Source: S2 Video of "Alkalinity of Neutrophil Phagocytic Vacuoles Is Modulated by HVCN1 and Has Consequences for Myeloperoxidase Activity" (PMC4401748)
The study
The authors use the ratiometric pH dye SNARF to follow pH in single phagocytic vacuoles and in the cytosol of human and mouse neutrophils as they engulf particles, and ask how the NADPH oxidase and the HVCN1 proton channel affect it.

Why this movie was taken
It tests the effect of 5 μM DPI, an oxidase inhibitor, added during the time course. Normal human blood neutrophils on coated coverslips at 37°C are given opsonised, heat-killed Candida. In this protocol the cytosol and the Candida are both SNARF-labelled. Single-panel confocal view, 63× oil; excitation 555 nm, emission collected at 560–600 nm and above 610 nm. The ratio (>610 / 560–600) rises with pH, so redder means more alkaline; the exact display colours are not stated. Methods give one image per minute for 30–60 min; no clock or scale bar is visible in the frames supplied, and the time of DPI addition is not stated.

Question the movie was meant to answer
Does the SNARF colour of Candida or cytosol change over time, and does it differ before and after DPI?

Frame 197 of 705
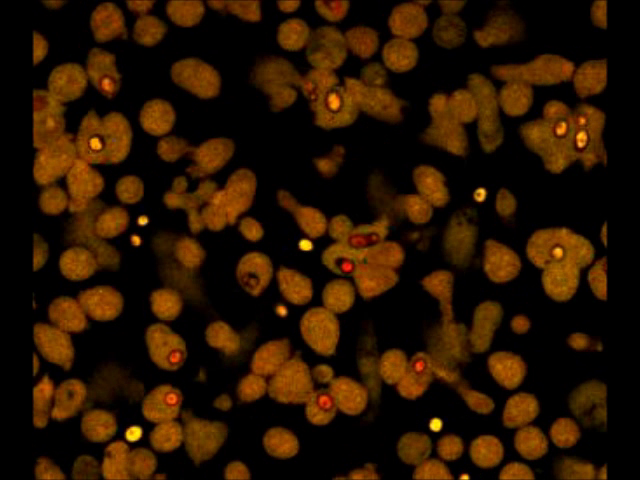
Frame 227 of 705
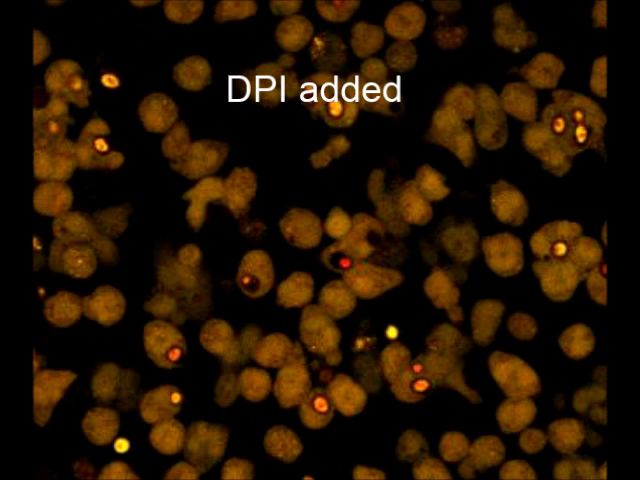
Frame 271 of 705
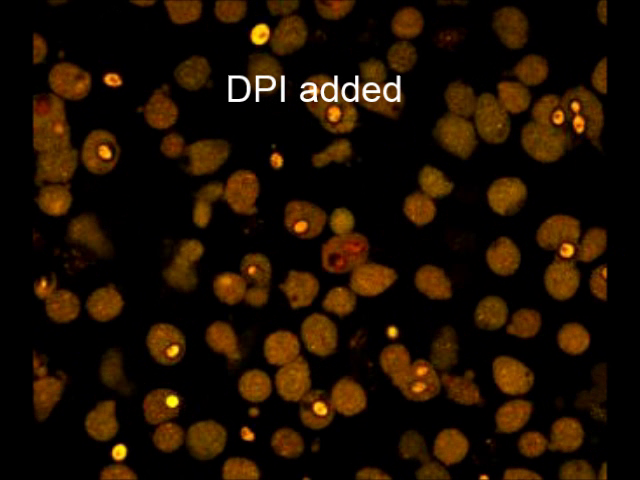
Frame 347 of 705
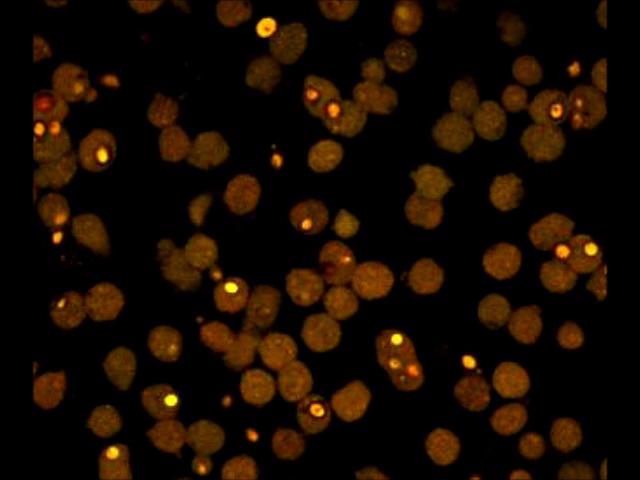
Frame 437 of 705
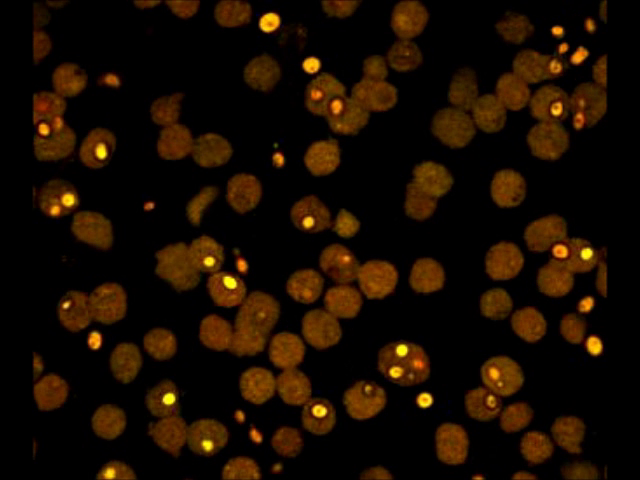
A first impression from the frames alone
Host cytosol flips from acid to alkaline as the brightest vacuolar yeast signal disappears. Seen: at 197-238 this cell's cytosol looks lower in ratio than its neighbours' and its lower vacuole holds an intensely high-ratio yeast. By 258-277 that yeast signal is gone, leaving a dark reddish cavity, and the whole cytosol is the highest in the field. It then eases back over many images. Established: the oxidase leaves protons in the cytosol, and HVCN1 can carry protons from cytosol to an alkaline vacuole. Inference: three causes are possible and not separated here. Proton export may overshoot once acid production stops. Cytosolic protons may drain into the still-alkaline vacuole. The vacuole may leak alkaline fluid or SNARF-labelled yeast material into the cytosol. The coincidence with yeast signal loss makes the leak worth testing; the notes considered overshoot and diffuse glow only.

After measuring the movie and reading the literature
One neutrophil turns briefly alkaline after oxidase block
After an oxidase blocker was added, one human white cell holding two yeast-filled compartments went from more acid to more alkaline than nearly all its neighbours and then eased back, while one compartment shrank and lost its alkaline colour and the other stayed alkaline; the cause is untested.

What follows rests on one cell, in one movie, in one focal plane; the test that would generalise it came out weak (p 0.076), and no test of mechanism could be run.

A neutrophil burning oxygen against swallowed yeast makes its vacuole alkaline and leaves acid in its cytosol. The first reader noticed a central cell carrying two yeast vacuoles whose cytosol seemed to flip from acid to alkaline just after DPI, when the brightest yeast vanished.

The flip is real. In cytosol away from the vacuoles the display ratio rose from 1.53 at frame 219 to 2.44 at 279, then eased to 2.17 by 443, while the right-hand neighbour stayed near 2.0 and the small touching cell near 1.6. Segmentation ranked the cell 1st to 5th of 81-89 between 263 and 323, and 20th by 413. The earlier acid state is less clean: the merged region ranked 48th of 85 at 235. The field shifted colour at DPI addition, so only relative values count. Before DPI, with two very red vacuoles in plane, cytosol at the same distances read only 1.75, so lateral glare is not the main cause; axial spill remains possible.

The vanished yeast is wrong. The lower yeast slips out of plane twice and returns at 279 and 331-345, still red in an intact cavity. What changes is the upper vacuole: it shrinks from about 320 pixels to 25 or fewer, and its yeast turns from strongly red to yellow. The cytosol was already rising before that finished.

A rebound is the likeliest account: acid production stops while proton removal goes on, perhaps helped by the shrinking vacuole. Only 6 of 22 tracked yeast-holding cells rose by more than 0.10, and 9 did not rise. Unloaded cells also rose, 4 of 28 by more than 0.15 against 3 of 10 loaded. Loaded cells also exceeded unloaded ones at times in S1 without DPI. A general effect is not established.

Much is known in kind. The source paper reports vacuole collapse with sudden cytosolic alkalinisation in a few Hvcn1-deficient cells; one in S3 goes far higher and stays there. Fig 3I contains human cells drifting up without DPI. The nearest paper, PMC5564471, remarks that cytoplasm looks more alkaline with DPI. What remains is a time course within one normal human cell whose two vacuoles diverge. Two likely relevant older papers could not be opened. It is a modest lead.

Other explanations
(1) Rupture or collapse of the upper vacuole as the main cause, about 20%. For: it shrinks, its outline is irregular at 279, and collapse with sudden cytosolic alkalinisation is documented in Hvcn1-/- cells. Against: cytosol was already +0.30 at 263 with that cavity present; shrinkage was gradual; the rise is far smaller than in the S3 cell, which reached 5-6. The final yeast colour (1.54) resembles that in the upper-left DPI-treated neighbour and does not separate acidified vacuole from release.
(2) Leak from the lower vacuole (the reader's proposal), about 3%. Against: yeast and cavity return, still alkaline, at 279, 323 and 331-345.
(3) Out-of-focus vacuolar light as main cause, about 12%. For: ratio at 279 falls with distance from the vacuoles (2.71, 2.51, 2.31 at 12-15, 15-18, 18-23 px), and the plane shifts. Against: at 205, with two very red vacuoles in plane, the same distances read 1.75-1.77; at 309-323 the far cytosol is 2.3-2.6 without decline; the rise is mostly loss of green. Axial spill is untested.
(4) Ordinary recovery after uptake plus cell-to-cell spread, unrelated to DPI, about 12%. For: Fig 3I shows human cells drifting up over 15-30 min without DPI; S1 recoveries; unloaded risers. Against: size and speed here.
(5) Whole-field colour shift, bleaching or other, about 3%: adjacent cells do not move with it.

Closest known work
Nearest: PMC5564471 (opened, passages), same laboratory and dye: a figure legend says human neutrophils given Candida with DPI have cytoplasm that appears more alkaline than in other conditions. Same: direction, cell, dye, drug. Different: a snapshot remark; no before-and-after in one cell. PMC4401748 (source, opened): vacuole collapse with sudden cytosolic alkalinisation in Hvcn1-/- cells; differs in genotype, size and absence of DPI. PMC5329019 (opened, passages): DPI acidifies vacuoles; nothing on cytosol after DPI in what I read. PMC6405516 (opened, passages): DPI and CGD phagosomal pH; no cytosolic overshoot in what I read. PMC7961965 (opened, passages): Hv1 review; none in what I read. Morgan et al. 2009 and Jankowski & Grinstein 2002 (cytosolic and phagosomal pH and the oxidase) are cited there and likely relevant but were not opened; the rebound may already be in them. Left as new: one time course in one normal human cell after DPI, with its two vacuoles diverging.

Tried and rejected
Leak of the lower yeast: rejected, yeast and cavity return. Abrupt upper collapse of 349 to 34 px: withdrawn after masking out background, which shows gradual shrinkage. Population overshoot as a finding: rejected as not established (13 of 22 up, 9 not; p 0.076; positive differences in S1 without DPI). Whole-field colour shift: present but too uniform to explain the cell. Positive control: the annulus ratio measurement detects the Hvcn1-/- cell in S3 rising from about 2.3-2.9 to 5-6.

